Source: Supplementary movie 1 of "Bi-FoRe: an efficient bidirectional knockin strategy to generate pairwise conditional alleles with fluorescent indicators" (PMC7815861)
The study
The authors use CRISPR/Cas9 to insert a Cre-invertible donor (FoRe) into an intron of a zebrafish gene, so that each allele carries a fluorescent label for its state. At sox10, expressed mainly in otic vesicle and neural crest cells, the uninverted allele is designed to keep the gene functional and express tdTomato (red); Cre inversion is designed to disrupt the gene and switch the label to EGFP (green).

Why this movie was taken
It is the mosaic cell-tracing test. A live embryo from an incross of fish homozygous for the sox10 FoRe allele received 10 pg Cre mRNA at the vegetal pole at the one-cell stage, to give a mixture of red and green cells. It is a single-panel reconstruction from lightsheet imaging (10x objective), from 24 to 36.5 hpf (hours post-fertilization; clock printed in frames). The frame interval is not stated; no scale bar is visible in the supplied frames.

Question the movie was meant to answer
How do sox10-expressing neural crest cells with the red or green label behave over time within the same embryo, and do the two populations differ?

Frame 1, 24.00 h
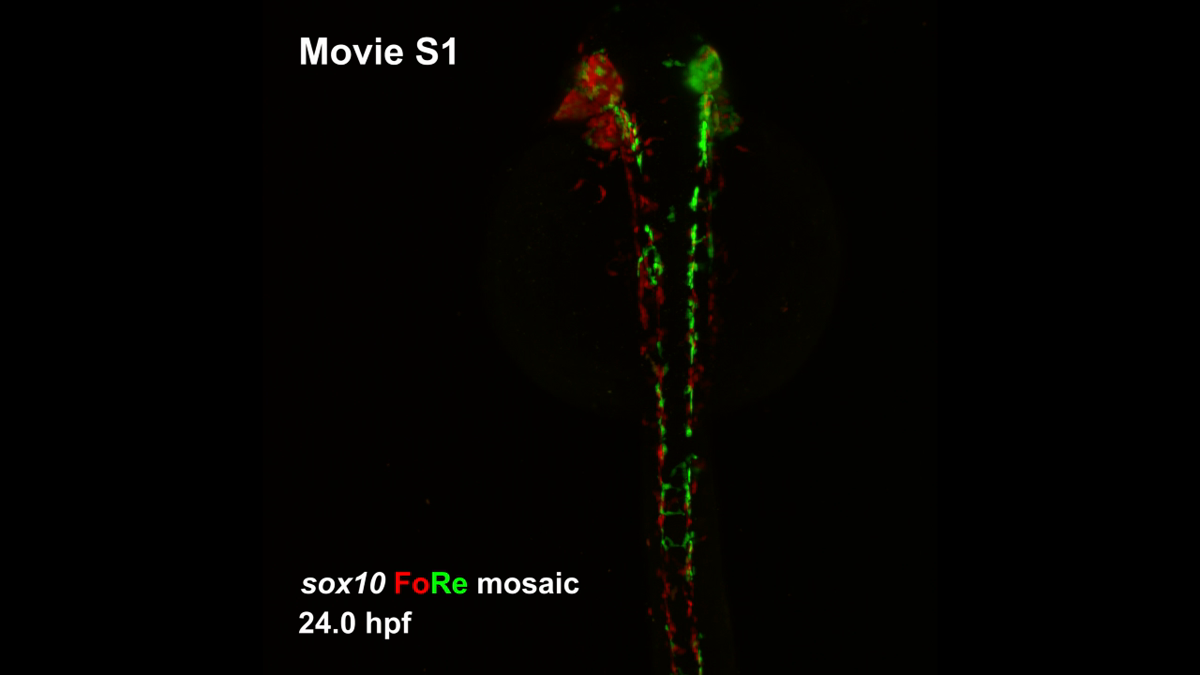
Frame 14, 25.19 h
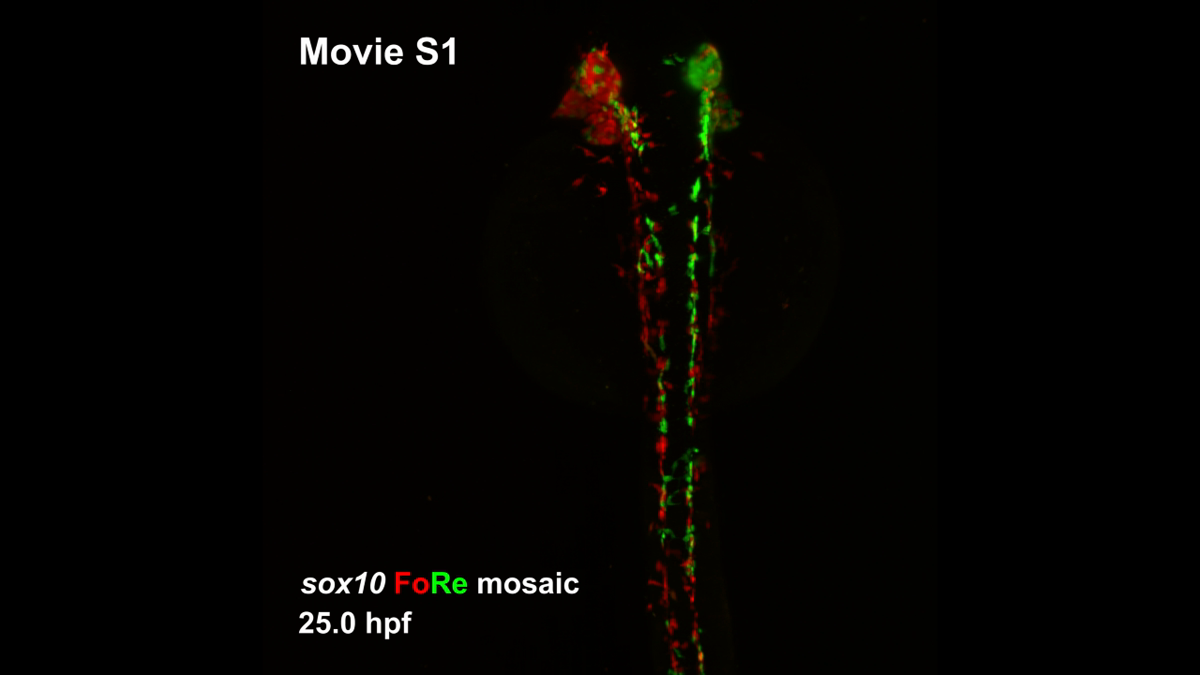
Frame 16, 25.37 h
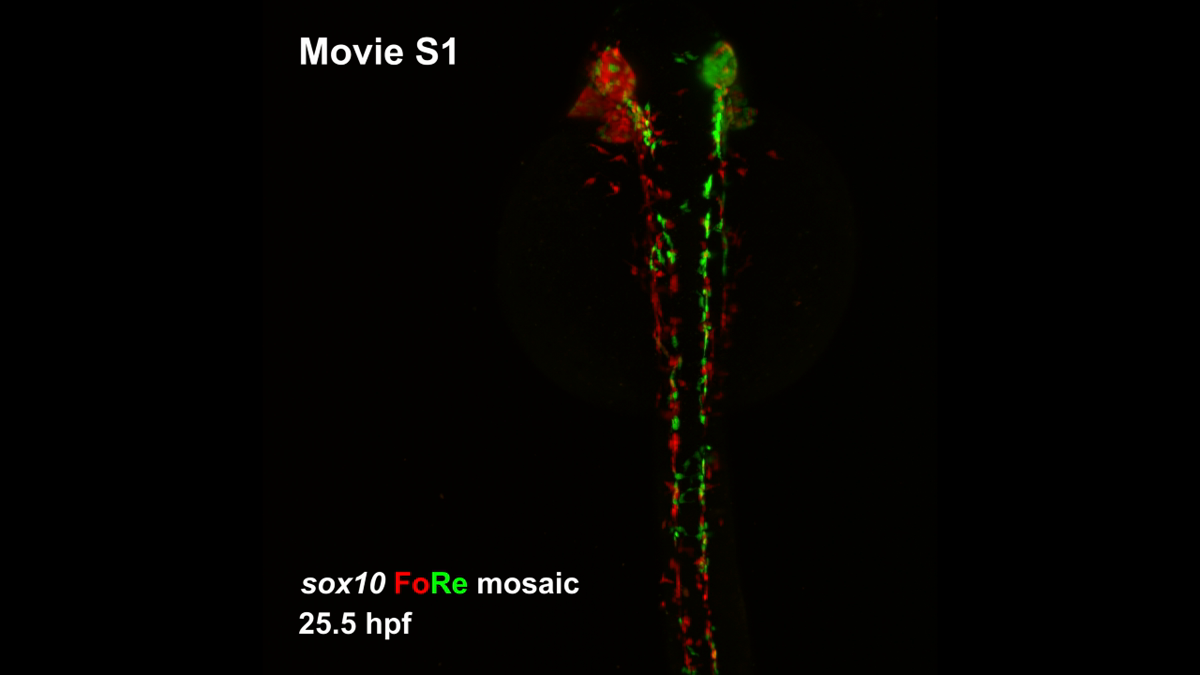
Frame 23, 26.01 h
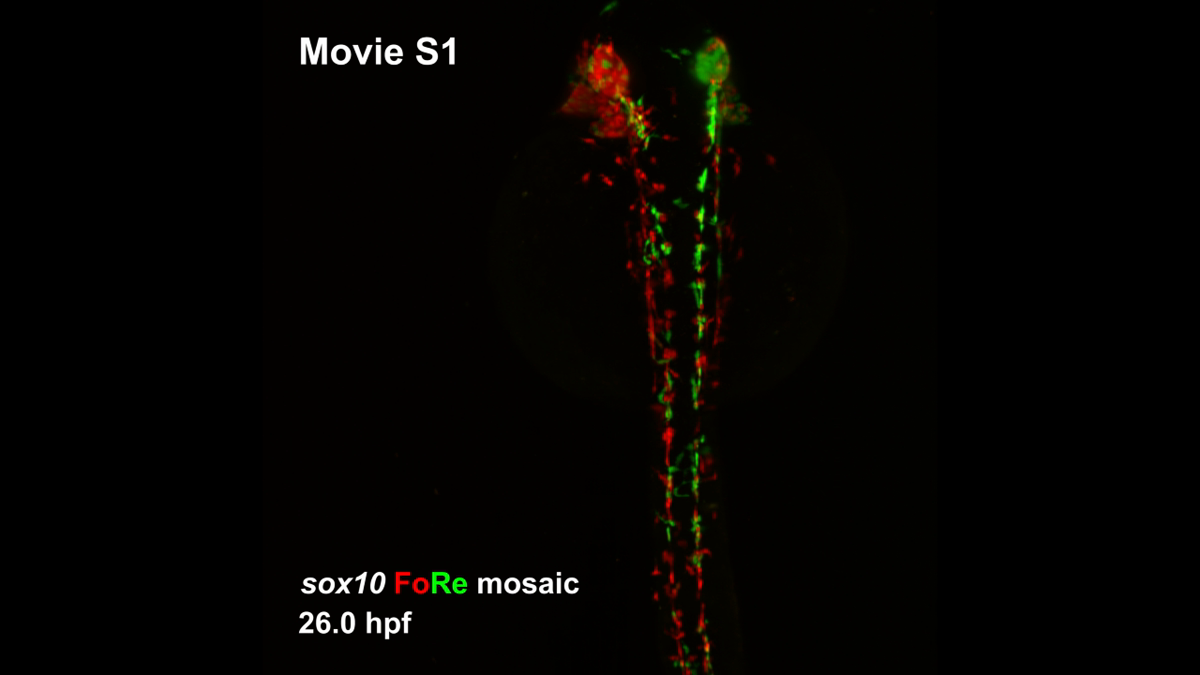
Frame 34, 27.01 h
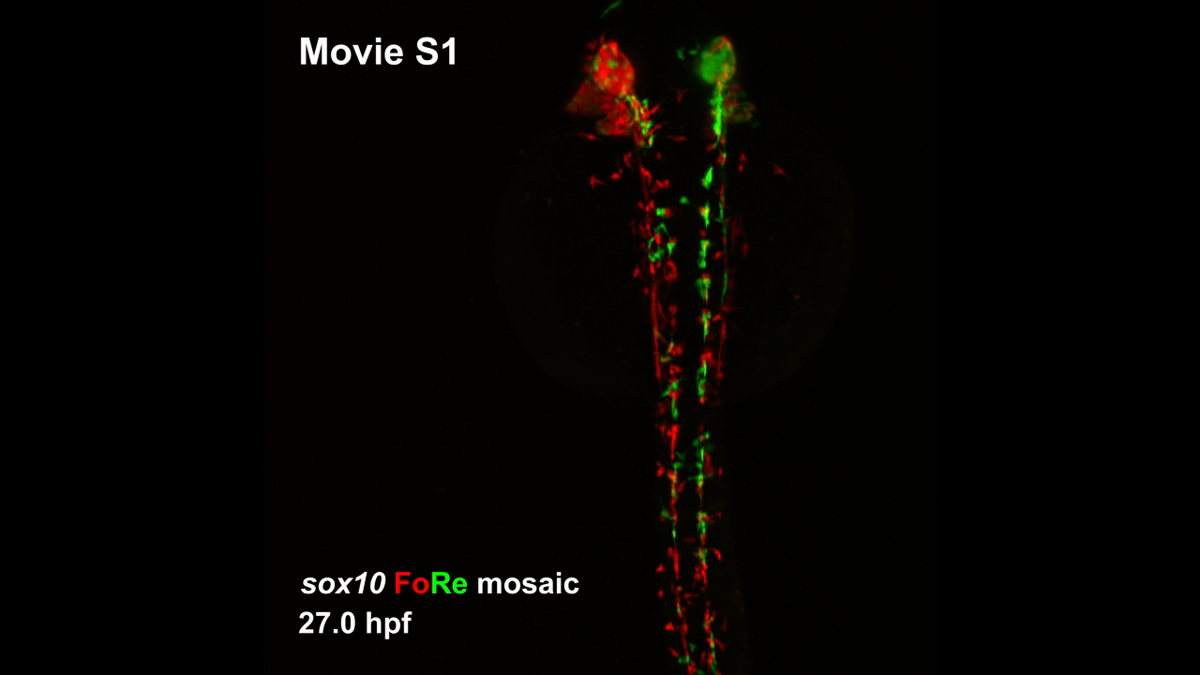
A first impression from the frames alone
EGFP cells with no obvious tdTomato migrate a long way tailward and pass tdTomato cells. Seen: a long EGFP profile, later two profiles in single file, moves tailward for about ten hours. It passes tdTomato bodies that hardly move, then slows between two tdTomato cells after about 34.7 h. Most other EGFP cells stay beside the medial strands. Known: lateral line glia need sox10 and are severely reduced in mutants. Inference: the Sox10 requirement may depend on route, be rescued by wild-type neighbours, or be masked by leftover Sox10 or a dim intact allele. The average of roughly two-thirds of a segment per hour is also slower than I would expect for the lateral line primordium, so the cell may be trailing along an existing nerve rather than keeping up with its tip.

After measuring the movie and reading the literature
One sox10-disrupted-label cell travels along flank track
In one fish embryo mixing normal (red) and sox10-disrupted (green) cells, one green profile, later seen as two linked bodies, moves about half a millimetre tailward along a nerve-like flank track at about the average pace of red cells there, although the figure legend says all green cells stayed in the middle.

What is missing comes first: there is no genotype, nerve marker, Sox10 stain or uniform-mutant time-lapse, and this is 1 green lineage on 1 of 2 flank tracts in 1 embryo. The movement is seen; its cause is untested.

In this mosaic embryo, red cells keep a working sox10 allele and green cells carry the disrupted one. The paper uses the movie to show that green neural crest cells fail to leave the midline. Its legend says all stayed in the middle; its text says most.

One green profile does not. On the right outer tract it starts behind the ear and moves tailward 308 pixels, about 480 um by the figure's scale bar. It clearly overtakes two tracked red bodies that drift only 3-4 um/h the other way. It averages 44 um/h, slow at first, 60-70 um/h in mid-route, then slow again after about 33.4 h. From about frame 76 it is two bodies joined by a thread; division cannot be decided. The stretch it crossed becomes nearly dark again, as expected of a cell rather than an axon.

The first reader's account needs correcting. Red fronts ahead on the same tract also move, at 46-47 um/h, so the green cell is not unusually slow.

Is it truly mutant? In clean stretches its red is about 5 units above background, against 100-200 in red cells of the tract, and red does not rise on average as it passes. Normal Sox10 and tdTomato share one transcript, so this argues against an intact allele or leftover protein. In mid-route, red neighbours overlap it and nothing can be said.

The likeliest identity, inferred, is a Schwann-cell precursor on the posterior lateral line nerve. Sox10 mutants are known to keep a few, usually only anteriorly, and this one stays within roughly 0.7 mm of the ear. It is therefore best read as a residual cell of a known kind, here followed live in a mosaic. Against this stand the reported cell-autonomous need for sox10 and the original allele's homozygote inset, which lacks the line seen in heterozygotes. A thin green line in the improved allele's defective embryo points the other way but may be a midline structure. A dim intact allele, help from neighbours and partial protein function stay open.

The narrow claim kept: at least one green profile in this movie leaves the middle rows and travels along a flank track, so the legend's 'all' is too strong. Live tracking in uniform homozygotes and mosaics, with axon and Sox10 labels, would decide the rest.

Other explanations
1. One functional allele with tdTomato too dim to see (about 17%). For: display-scaled compressed video; the heterozygote inset has a bright horizontal EGFP line, the homozygote inset does not (different field heights, low resolution); mid-route red cannot be separated from neighbours. Against: half-dose red should be very roughly 60-100 by scaling tract cells; about 5 above background is measured in clean stretches.
2. Need relieved by wild-type neighbours or leaders (about 12%). For: red fronts run ahead. Against: reported cell autonomy. Untested.
3. Partial function of the truncated EGFP-allele protein (about 5%). For: it keeps upstream exons; a thin EGFP trunk line of uncertain identity appears in the Bi-FoRe defective embryo (Fig 3F). Against: loss of pigment.
4. Axon, primordium or object outside the nerve (about 5%). Against: nearly empty track behind, thin discrete bodies. For: depth lost in projection; faint residual green behind.
5. Drift or registration artefact (about 1%). Against: stationary controls.

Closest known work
Nearest, PMC5333849 (passages opened): sox10-mutant zebrafish keep few Schwann precursors on the posterior lateral line nerve, usually only anteriorly. Same: residual cells on this nerve. Left as new: live tracking of one EGFP-only cell beside red cells in a mosaic.
PMC3957165 (passages opened): Schwann cells migrate along lateral line axons; lists sox10 mutants as lacking them; cites Grant et al. 2005 for cell-autonomous need. Opposite expectation for a mutant cell. Grant et al. was not opened.
PMC4214607 (passages opened): mosaic Schwann cells on this nerve, not sox10 mutant, in regeneration.
PMC9129880 (search result only): leaders and followers in trunk crest, no sox10 mosaic mentioned.

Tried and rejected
Drift: rejected with stationary red landmarks. Co-moving tdTomato: no average excess, with little power inside overlaps. An automatic edge follower lost the cell after about frame 75 and was discarded. 'Unusually slow' was not supported: mean rate near the red fronts, although the cell is slower at the start and end and faster in mid-route. Left tract: no second case. The primordium is not visible, so no comparison with it was possible.

